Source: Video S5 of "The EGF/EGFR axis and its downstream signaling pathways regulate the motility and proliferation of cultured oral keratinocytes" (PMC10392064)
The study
The authors grow primary human oral keratinocytes, from oral mucosa of minor dentoalveolar surgery patients, without serum or feeder cells. They vary growth supplements, silence receptors with siRNA and add signalling inhibitors, then measure cell and colony motion by optical flow on time-lapse images, and proliferation by population doubling time.

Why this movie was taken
It is the Src-inhibitor condition of an inhibitor series. Cells (passage 2 to 5) are in basal medium with 1 ng/mL EGF and 5 µM PP2, an inhibitor of Src family kinases. Companion movies show no EGF, EGF alone and other inhibitors. Single-panel, unlabelled greyscale phase-contrast view with no fluorescent marker, 4x objective. The methods give one image every 15 min for 24 h; the file has 97 frames. Imaging began about 36 h or more after the inhibitor was added. No clock or scale bar is printed.

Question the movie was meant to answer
How do the cells and colonies move, and how are they arranged, over a day in EGF plus PP2?

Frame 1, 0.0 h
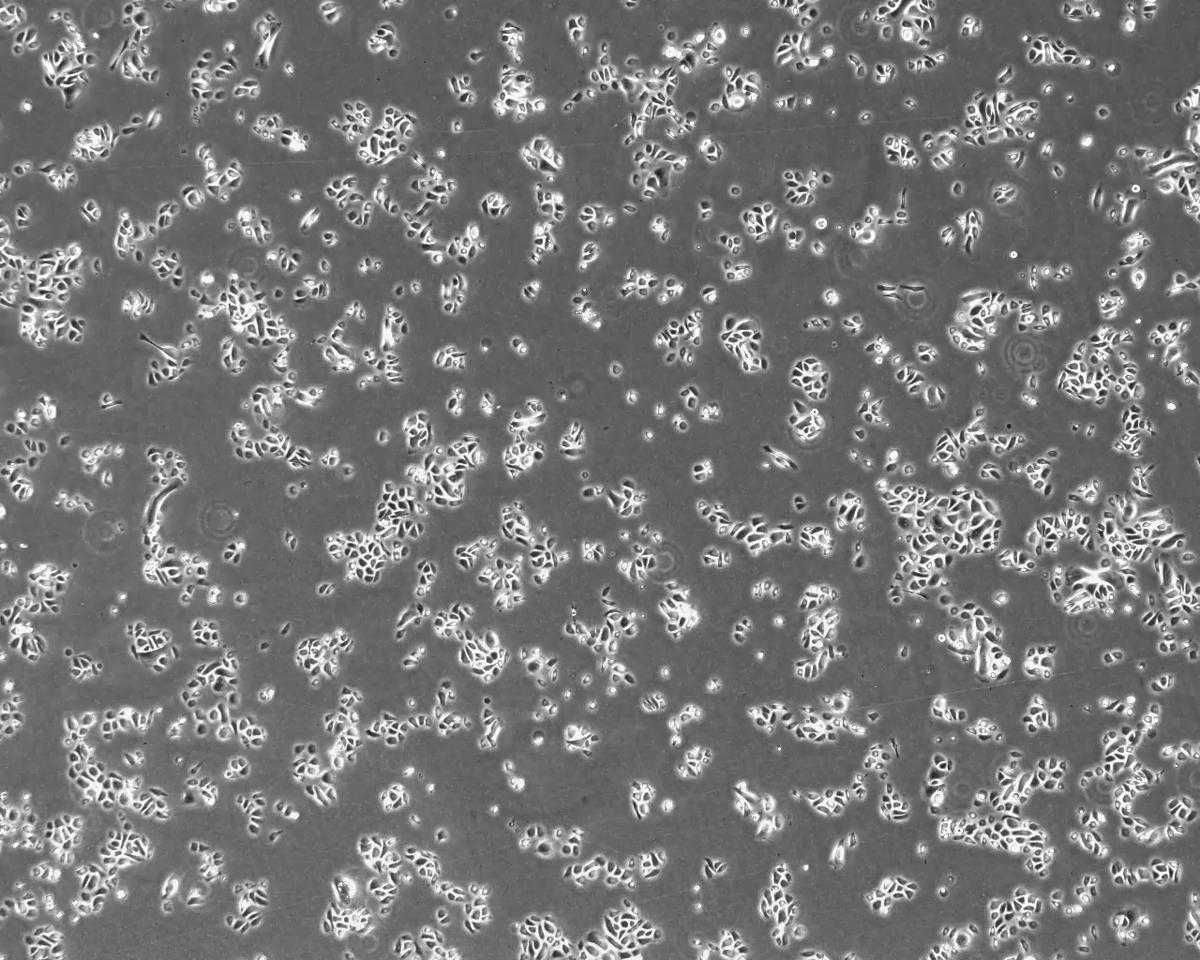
These are primary oral keratinocytes, the cells that build the mucosal epithelium, growing here without feeder cells, so they rely on one another and the dish for adhesion. In keratinocytes generally, EGF activates EGFR, which signals through ERK, PI3K and Src family kinases. Src helps turn over focal adhesions through FAK and p130Cas, supports protrusion, and can loosen cadherin junctions. PP2 therefore asks whether EGF can still drive cell and colony movement when Src family activity is blocked, although PP2 also hits some other kinases.

After at least a day and a half in inhibitor, the cells are attached and mostly gathered into many small islands, from a few cells to several dozen, with bare substrate between them. Most are small and angular, and bright phase halos outline them even inside islands, suggesting that they are thick and only modestly spread, with incompletely sealed contacts. Few show an obvious broad lamella. Some islands contain larger, elongated cells, perhaps differentiating or stretched by neighbours, and a few isolated spindle cells could be polarised keratinocytes or stray fibroblasts. Scattered round, bright cells may be dividing, poorly attached or dying. The ragged, chained islands could reflect either past migration or growth where cells settled; one frame cannot show whether they are moving.

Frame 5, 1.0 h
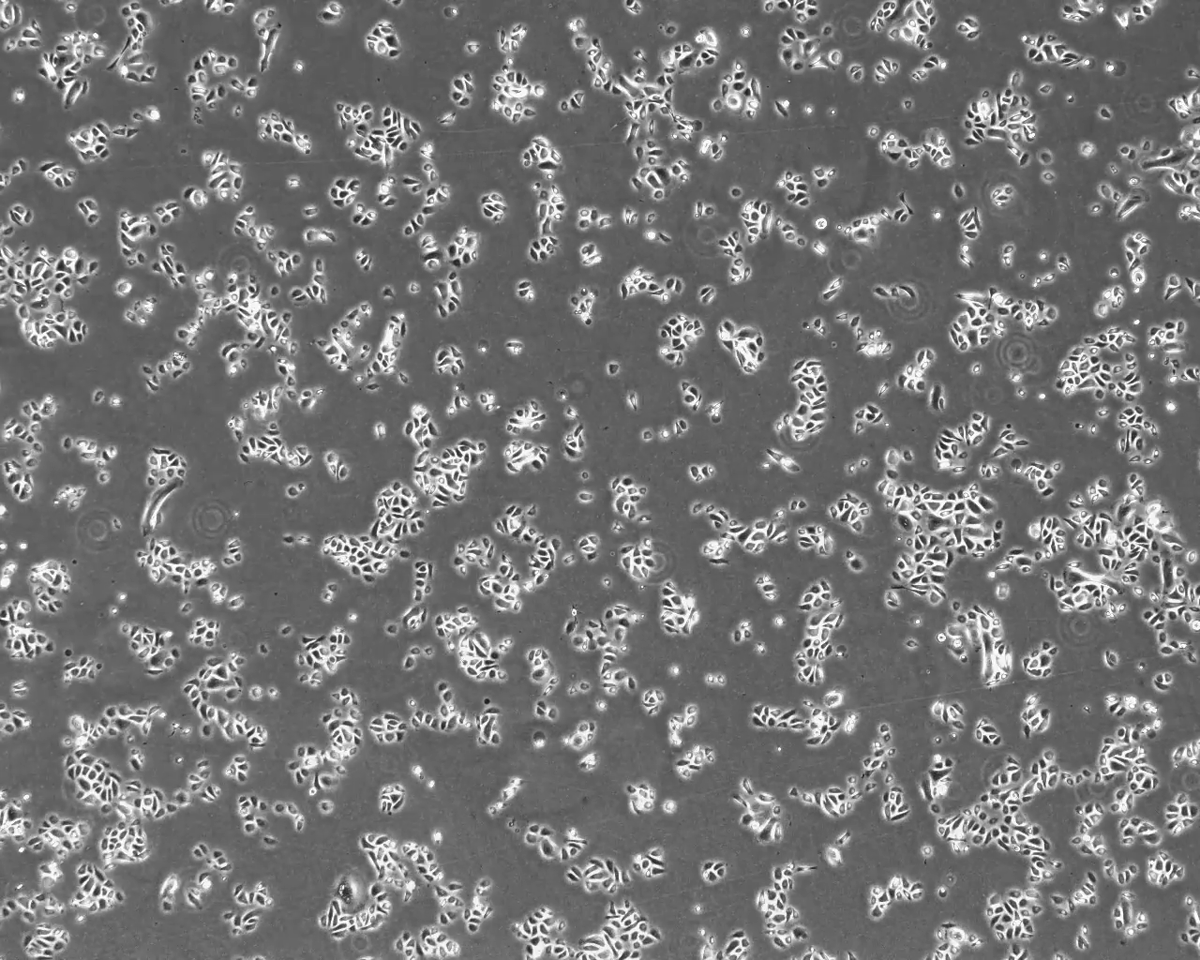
The keratinocytes are clearly motile despite PP2, but their steps are short: within an hour a typical cell that can be followed shifts by about half the spacing between neighbours, and only the fastest tenth by about a full spacing. That is enough for cells to trade neighbours, so islands change outline while staying broadly in place. Neighbouring islands also join. In the right half, two compact islands touch by about half an hour and then form one elongated island, and another pair nearby becomes a chain. Cells inside islands reorient too, so contacts must be remodelling while still holding most cells together.

Some spindle cells shorten their long processes and become compact, which suggests that actomyosin pulls in the tail once its adhesions release. Residual Src activity, or EGF signalling through ERK, PI3K and Rac, could sustain this motility; the movie cannot tell these apart. In the companion field with EGF alone, cells move roughly twice as fast, which fits a brake by PP2, although one field per condition cannot exclude differences between cultures. I see no shared direction across the field, so this looks like local wandering and cohesion rather than directed sheet migration. The ragged islands noted earlier are therefore being actively reshaped.

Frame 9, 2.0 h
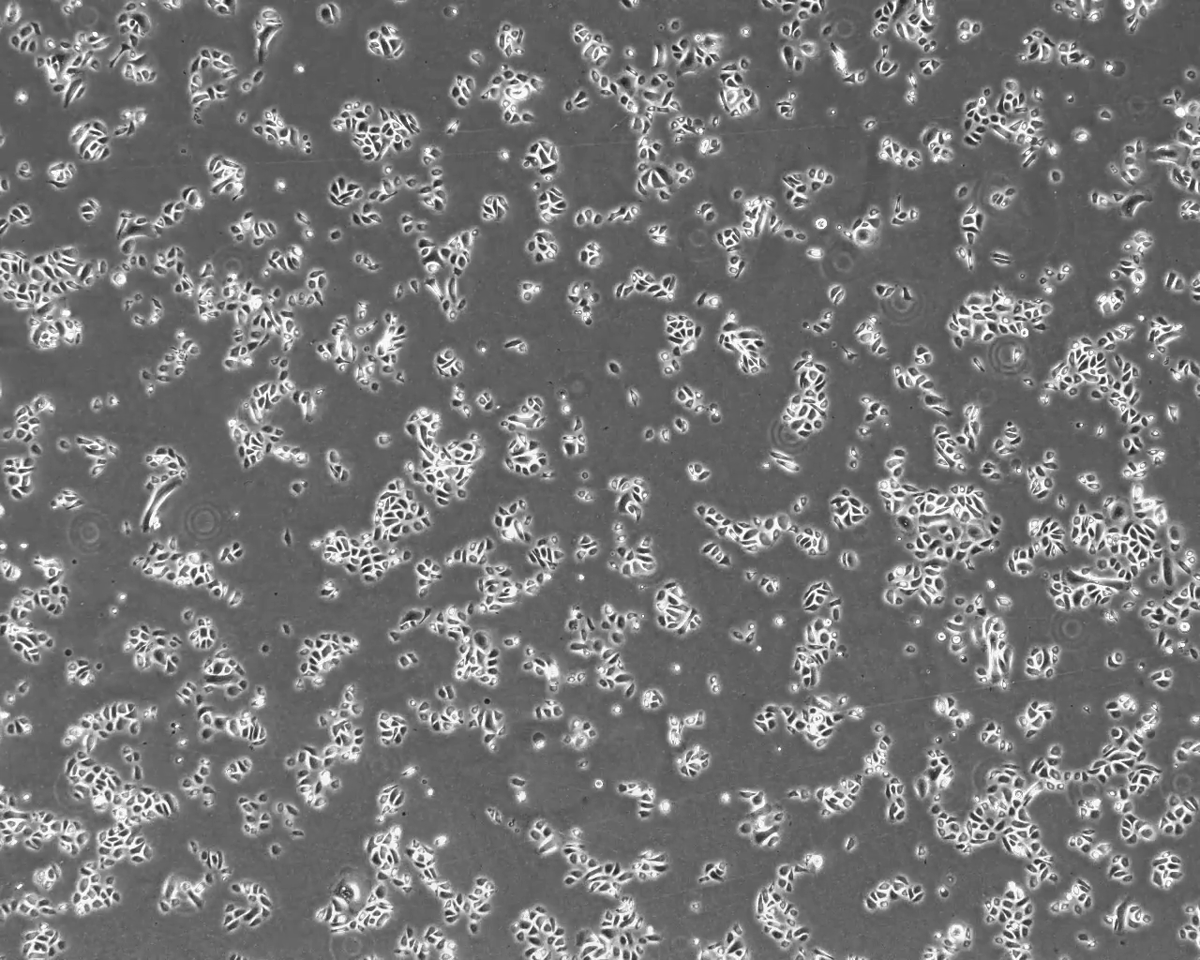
The islands now split as well as join, so PP2 has not locked these keratinocytes into stable colonies. In the large island right of centre, the lower lobe is joined to the main mass at first, the bridge narrows by about 1.5 h, and by 2.0 h bare substrate largely separates the two. The main mass meanwhile gains a smoother, tighter edge. Just above it, a ragged island pulls apart into two columns by about 1.5 h, which touch again only through a narrow neck at 2.0 h, while left of centre small clusters join into a wedge. In the lower centre, a rounded, bright cell crosses about two neighbour spacings of bare substrate in 45 minutes, so roundness here need not mean death.

Lobes probably part when cells crawling different ways pull harder than their junctions can hold, while actomyosin tension and cadherin adhesion round up what remains. Src inhibition strengthens cadherin contacts in several tumour-cell models, yet head and neck carcinoma cells need Src family activity to keep theirs (PMC4480700), so compaction cannot be read as a simple effect of PP2; here contacts clearly still break. Rearrangement continues at a similar pace, with still no shared direction, so the pattern reflects a balance of joining and separation rather than steady growth into a sheet.

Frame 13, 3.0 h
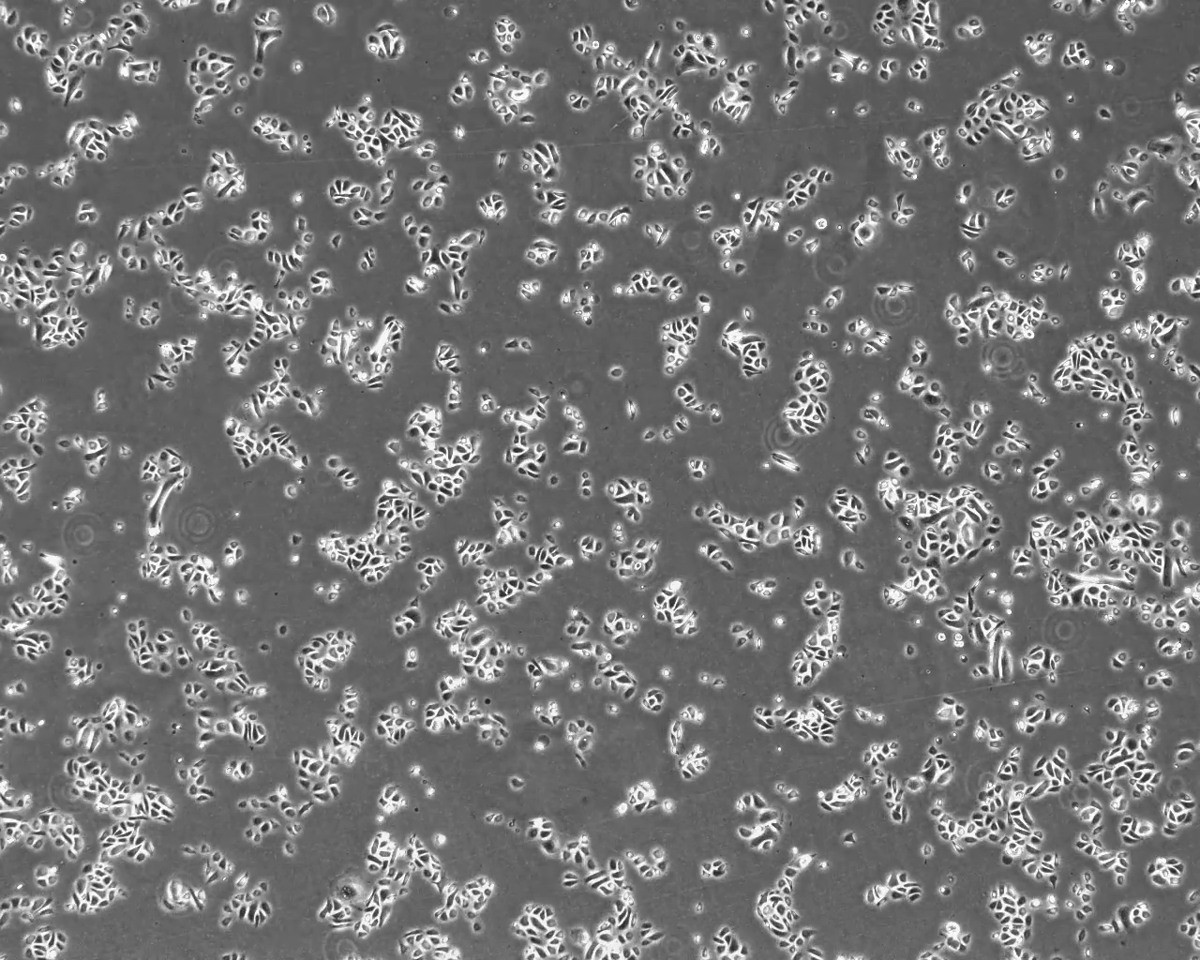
The keratinocytes keep sorting themselves into compact islands, and the edges of those islands are becoming more organised. The ragged island at the right, above the large cluster, draws in its loose edge cells and by 3.0 h has a smooth, domed border; one near the top right does the same. Near the top centre, an island loses the cell bridge to its neighbour above and rounds into a rosette. Probably, rim cells align along the edge and share actomyosin tension through cadherin junctions, which pulls stragglers in and strains thin bridges.

Joining continues too: right of centre, a small cluster stretches toward the next island and lines up with it as a near-continuous chain, while a short column nearby breaks up. The largest elongated cells hardly move while small neighbours rearrange around them, which fits the earlier guess that some are differentiating, more firmly attached cells. Despite PP2, local motility shows no obvious slowing, and there is still no shared direction.

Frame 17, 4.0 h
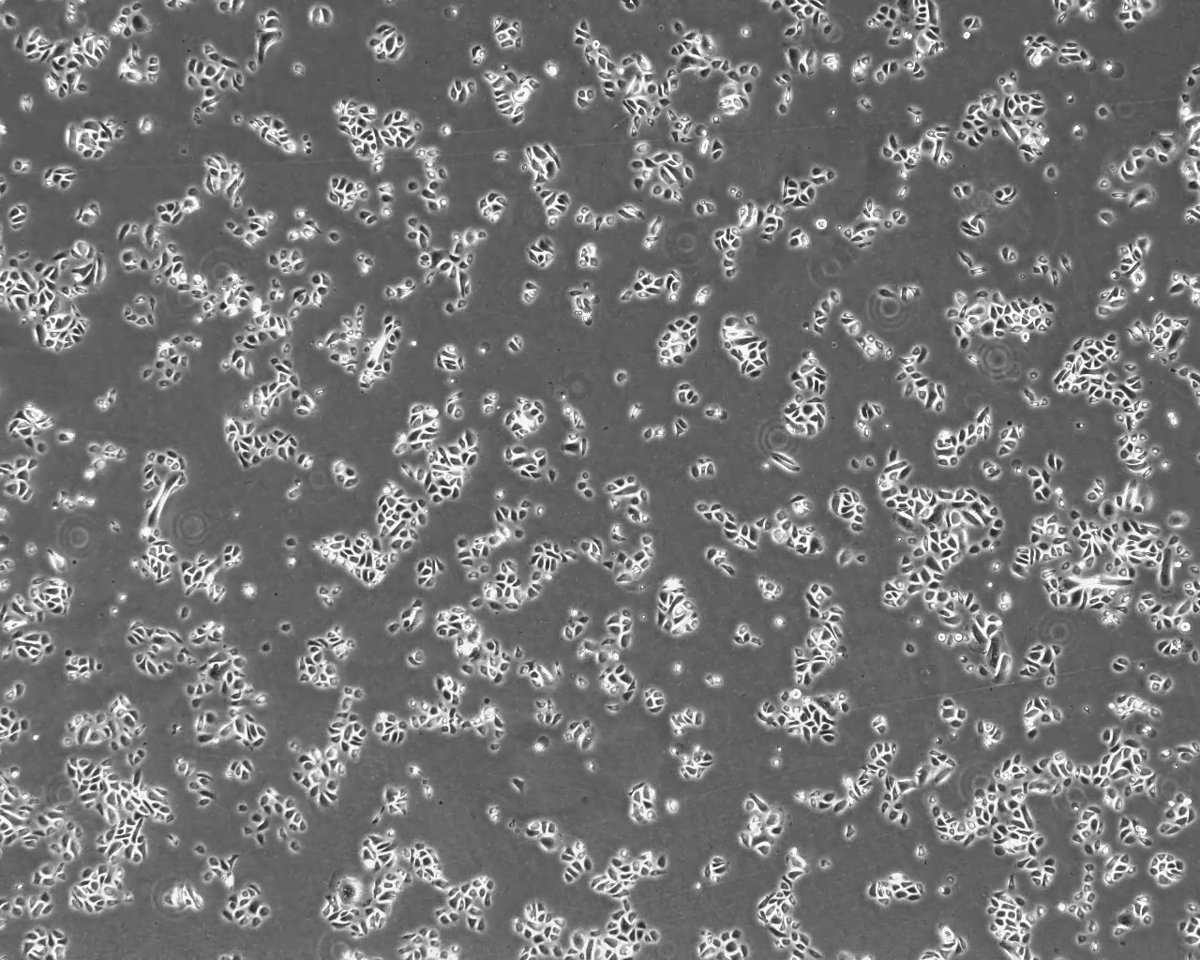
The keratinocytes are now linking islands into longer networks, so contacts broken earlier can re-form under PP2. Right of centre, the lobe that separated from the large island by 2.0 h reaches it again by about 3.5 h. It also connects with the group below that holds the long cells, leaving one winding strand by 4.0 h. The earlier split was therefore reversible. Toward the lower right, separate clusters stretch toward one another and join into a nearly continuous band.

Probably, edge cells crawl across short gaps, and cadherin contacts capture neighbours on touching; growth alone is unlikely to bridge gaps this quickly. Compaction continues locally, with loose cells near the centre gathering into a rosette. The paired long cells in the new strand tilt and appear shorter as small neighbours crowd in, so not all the large cells are as fixed as I suggested. A few round, bright cells appear on the island to their lower left, possibly in mitosis, but no division is resolved.

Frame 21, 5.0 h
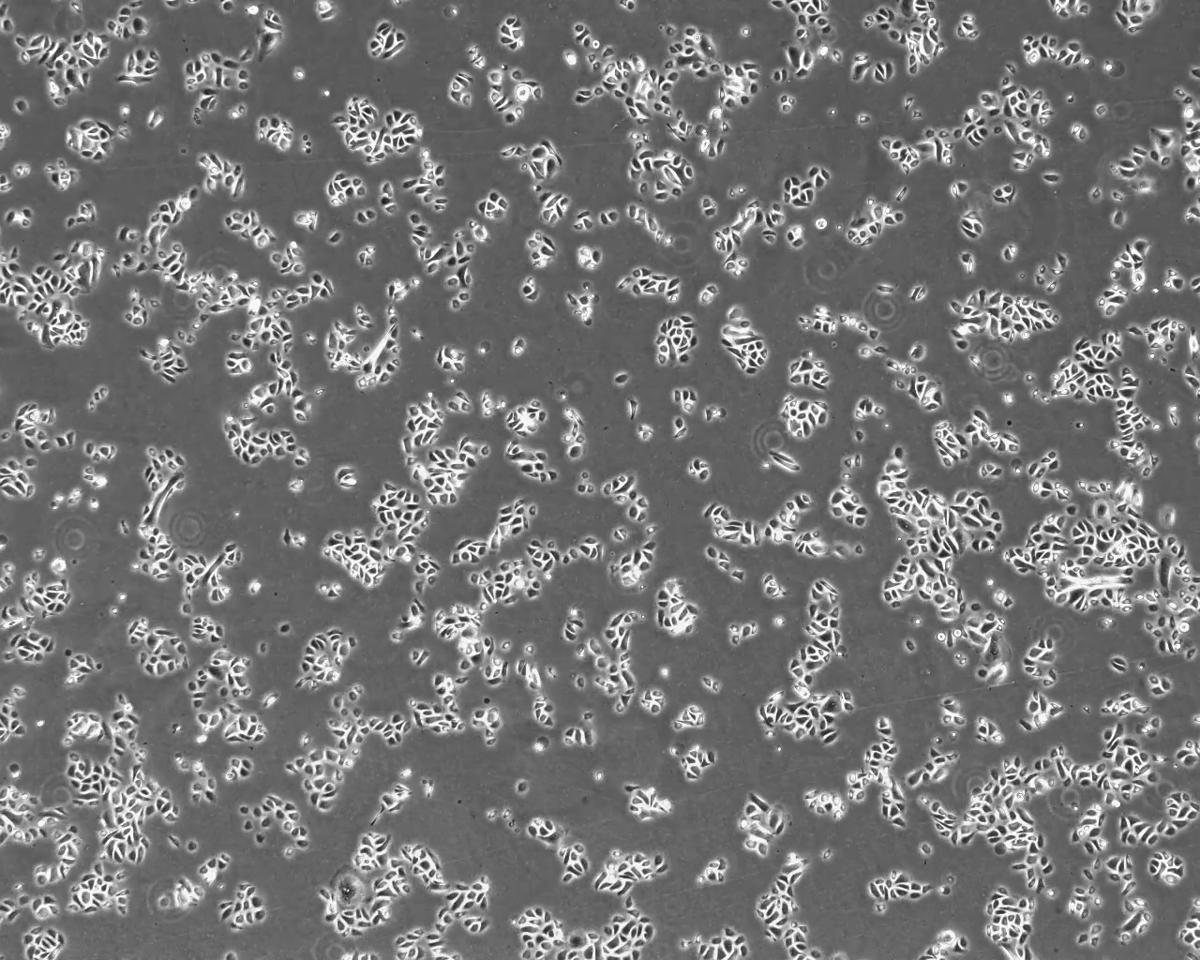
The keratinocytes keep exchanging contacts rather than merging steadily. In the right half, a stacked pair of islands that touched at 4.0 h gradually parts into two rounded clusters by 5.0 h. Nearby, a small cluster is captured by a neighbouring island by about 4.5 h, forming a bent chain, and the column farther down closes its gap with the island below. The winding strand is thinning again just above its long-celled group, so that link is weak.

Compaction is clearest in the large island near the right edge: small cells close ranks above the long, bright cells, which barely move, again suggesting firmer adhesion. The wedge left of centre draws in its pointed tip, and ragged islands elsewhere become smoother ovals. Cortical tension and cadherin adhesion probably tighten each group, while crawling cells strain narrow links. PP2 thus leaves both adhesion and motility active, although the cells crawl more slowly than in the companion EGF-alone field.

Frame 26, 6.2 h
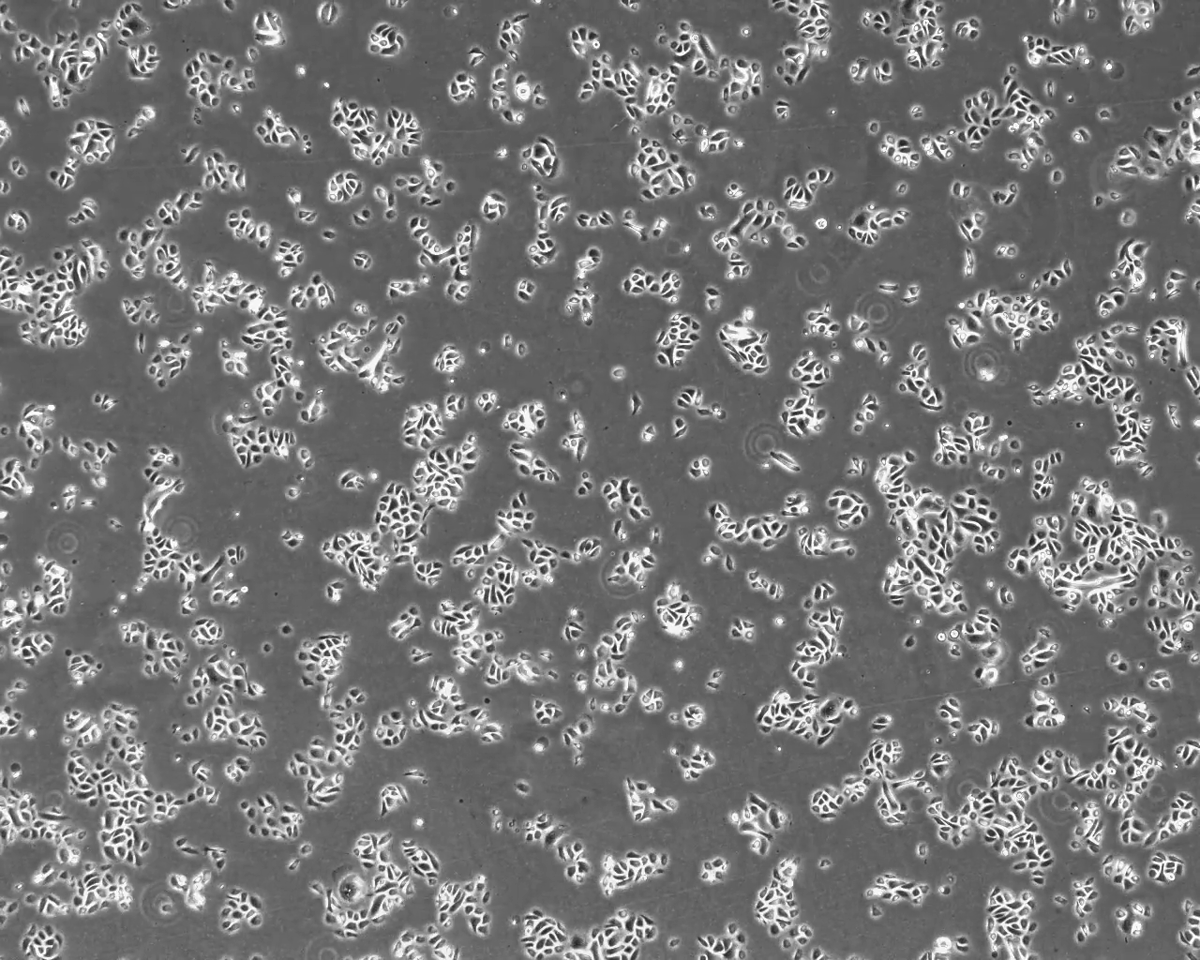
The keratinocytes are still making and breaking contacts, and compact islands prove as reversible as the links between them. In the right half, an oval, tightly packed island loosens: its left-hand cells spread apart and its smooth border becomes scalloped. A diagonal chain of clusters nearby breaks into separate groups. Just above the large island right of centre, however, another group gathers its trailing cells into a tighter cluster and leaves a few behind. The column that closed its gap by 5.0 h parts from the island below again, and the weak strand leading to the long-celled group now looks severed.

Crawling cells probably pull against neighbours until cadherin links yield, then re-form them where they meet, so a smooth rim is a temporary balance of forces. In the large island near the right edge, the straight long cells bend and appear shorter as small neighbours shift above them. My repeated inference of firm adhesion was therefore too strong; these cells may be deformed by neighbours while partly anchored.

